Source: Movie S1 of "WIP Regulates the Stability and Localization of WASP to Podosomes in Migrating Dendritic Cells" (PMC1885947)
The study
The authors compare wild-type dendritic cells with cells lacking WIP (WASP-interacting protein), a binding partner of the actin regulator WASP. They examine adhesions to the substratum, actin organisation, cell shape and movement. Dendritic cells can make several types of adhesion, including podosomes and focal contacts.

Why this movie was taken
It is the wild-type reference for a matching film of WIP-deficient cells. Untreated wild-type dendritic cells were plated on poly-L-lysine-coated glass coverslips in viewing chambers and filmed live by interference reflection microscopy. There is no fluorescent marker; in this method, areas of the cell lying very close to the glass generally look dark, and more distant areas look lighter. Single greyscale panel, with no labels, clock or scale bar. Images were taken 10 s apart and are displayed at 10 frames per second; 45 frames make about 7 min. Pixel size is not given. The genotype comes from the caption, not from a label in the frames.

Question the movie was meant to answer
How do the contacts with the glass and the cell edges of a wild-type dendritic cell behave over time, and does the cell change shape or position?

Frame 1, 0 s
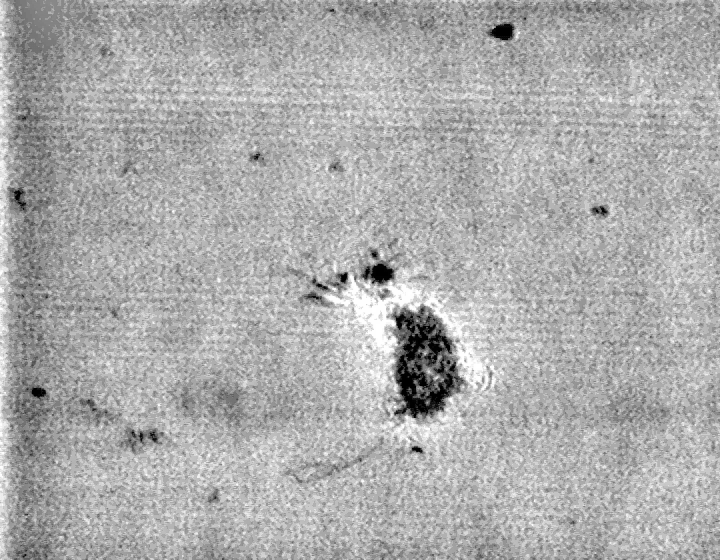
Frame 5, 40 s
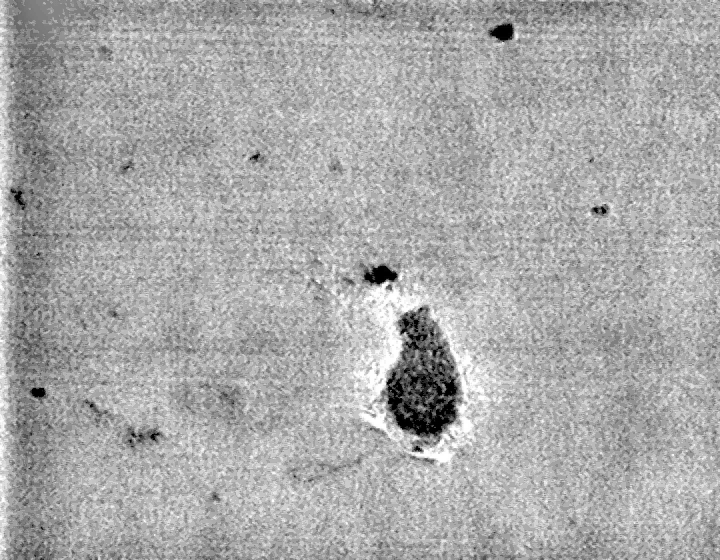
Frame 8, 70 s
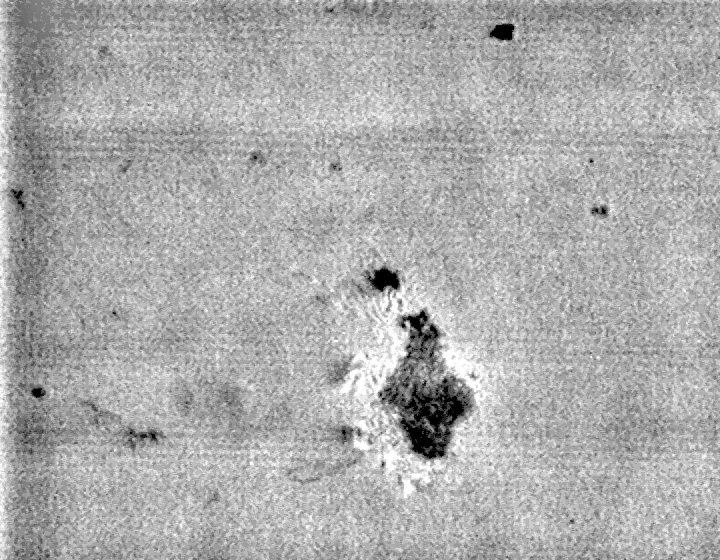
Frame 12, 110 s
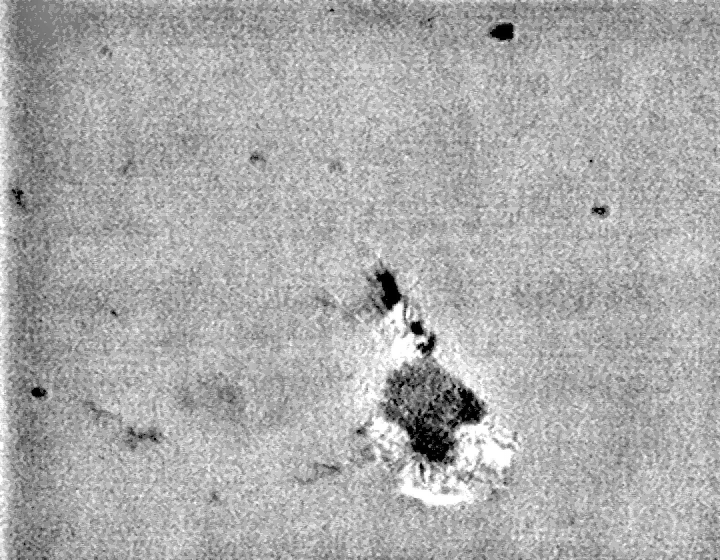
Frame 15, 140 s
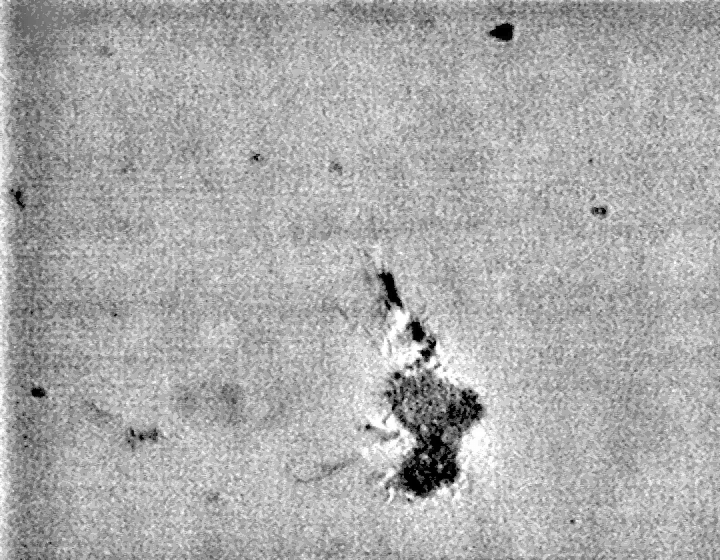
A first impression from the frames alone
Rear contacts seem to follow one repeated sequence: dense blob, elongated streak, then fine paired lines, offset in time along the tail. Seen: the outermost anchor is a dense blob until about 70 s, lengthens at 80-120 s, narrows by 160 s and becomes fine, partly paired lines at 170-190 s. The neck contact, nearer the cell, repeats this later: two blobs at 80-150 s, streaks and a fork at 190-280 s, and two parallel lines by about 320-380 s. The strand present at 0 s also has two limbs joined at its outer end. Inference: the middle of each footprint may lift or empty before its margins, leaving an outline of membrane. The starting loop could then be a relic of an earlier tail. The notes treat these structures separately. Known: migrating cells can leave retraction fibres. The staged change from blob to paired lines is not explained by the background. A thin ribbon could give a paired fringe optically.

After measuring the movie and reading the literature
Dendritic cell's sticky tail becomes fine lines
In one crawling dendritic cell, two dense rear contacts shrink to fine lines that stay on the glass; they do so in different ways, and only in one small part do the lines look like the edges of an emptied contact.

First, the limits. There is one wild-type cell with two rear contacts. The WIP-deficient film has no releasing tail, so repetition cannot be tested. Membrane dye, adhesion marker and second-wavelength tests cannot be run on these data. A centre-or-margin test was run and gave a mixed result.

As the cell leaves, both rear contacts shrink from dense patches to fine lines (2 of 2). The outer anchor narrows from 36x20 to 40x9 pixels between 50 and 160 s, though its area peaks in between. Its darkest value then weakens from -154 to -81 grey levels within about 20 s. The neck forms clear paired lines from 180 s: the centre stands 32-57 grey levels above the shallower limb in the upper neck, against a matched null of 8-15. A fixed spot excludes drift above about a pixel.

The first reader's single sequence does not hold. The upper anchor keeps one minimum. The lower-anchor pair appears where there had been only bright halo. The neck began as two blobs. The left line runs along the centre of the upper blob in 6 of 6 rows, not its margins. Limbs lengthen overall towards the cell and end at different positions. This fits retraction fibres: strands pinned at strong contacts and drawn out by the leaving cell. I put this at about 70%; what the lines are made of, and what pulls them, is inferred.

Some measurements go the other way. In the lower neck blob, the right line is near the centre in the upper 3 rows but at the right margin in the lowest 3 of 7, and the other limb lies near the left margin. The middle neck passes from one dense spot to two limbs, with the doublet index rising from -11 to +35. The lower anchor is already hollow when it first darkens. Local emptying of one contact is therefore possible. Two strands parting at a fork would look the same, and the fork's end does move towards the cell until 360 s. A ribbon fringe also remains possible. Heavy clipping of the early anchor could hide a doublet.

The source paper reports a retracting tail; its kymograph of this cell shows a persistent dark line without comment. Its fixed wild-type cells carry fine fibres. Anchored, branched retraction fibres are known. What is new is a small time record in one cell.

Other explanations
1. Middle lifts before margins, leaving an outline. As the general rule: about 5%; upper anchor and upper neck blob (6 of 6 rows central) are against it. As a local event in the lower neck blob and fork: about 20%; for it are rows y 352-358 and D rising from -11 to +35. Two strands separating at a fork would look the same.

2. Ribbon seen as a fringe pair: about 10%. For: one wavelength (546 nm); centre returns near background at the neck (-1 to +10). Against: limbs have different depths and ends. Not excluded without a second wavelength.

3. Display or compression artefact: under 3% for the late doublets (null). Clipping does limit early frames.

4. Loop as relic of an earlier tail: possible, cannot be tested. Only its two limbs and later shortening are seen.

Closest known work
Nearest: PMC11900186 (passages opened): crawling cells leave retraction fibres, about 100 nm thick, anchored at tips and at discrete places, mostly branched with three-way junctions. Same: anchored, forked fine strands behind a moving cell. Differs: L929 cells, about migrasomes; no interference reflection history of a contact turning to lines.
PMC9786993 (passages opened): review of fibres with branch points; no contact timing.
PMC2994845 (passages opened): calpain-blocked T cells pull thin LFA-1 rear extensions that rupture; drug-induced, different label.
PMC3522597 (passages opened): rear tails in cancer cells; little overlap.
Left as new: only the 10-s record, in one dendritic cell, of two rear contacts becoming lines, and the moving neck fork. The searches made found no such record, but cover only open-access titles and abstracts.

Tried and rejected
One shared blob-streak-doublet programme: the upper anchor never splits, and the lower-anchor pair had no dense stage. My own first wording that each neck line follows one blob's centre: narrowed, because it holds for the upper blob (6 of 6 rows) but not for the lower part of the lower blob. Background marks as a drift test: many occur in both films. Automatic line-end tracking of the left anchor limb at f35-39 (jumps to y 322): not relied on. First background null used one 11-frame window; replaced by window-matched nulls. WIP-/- film as a release control: no release.

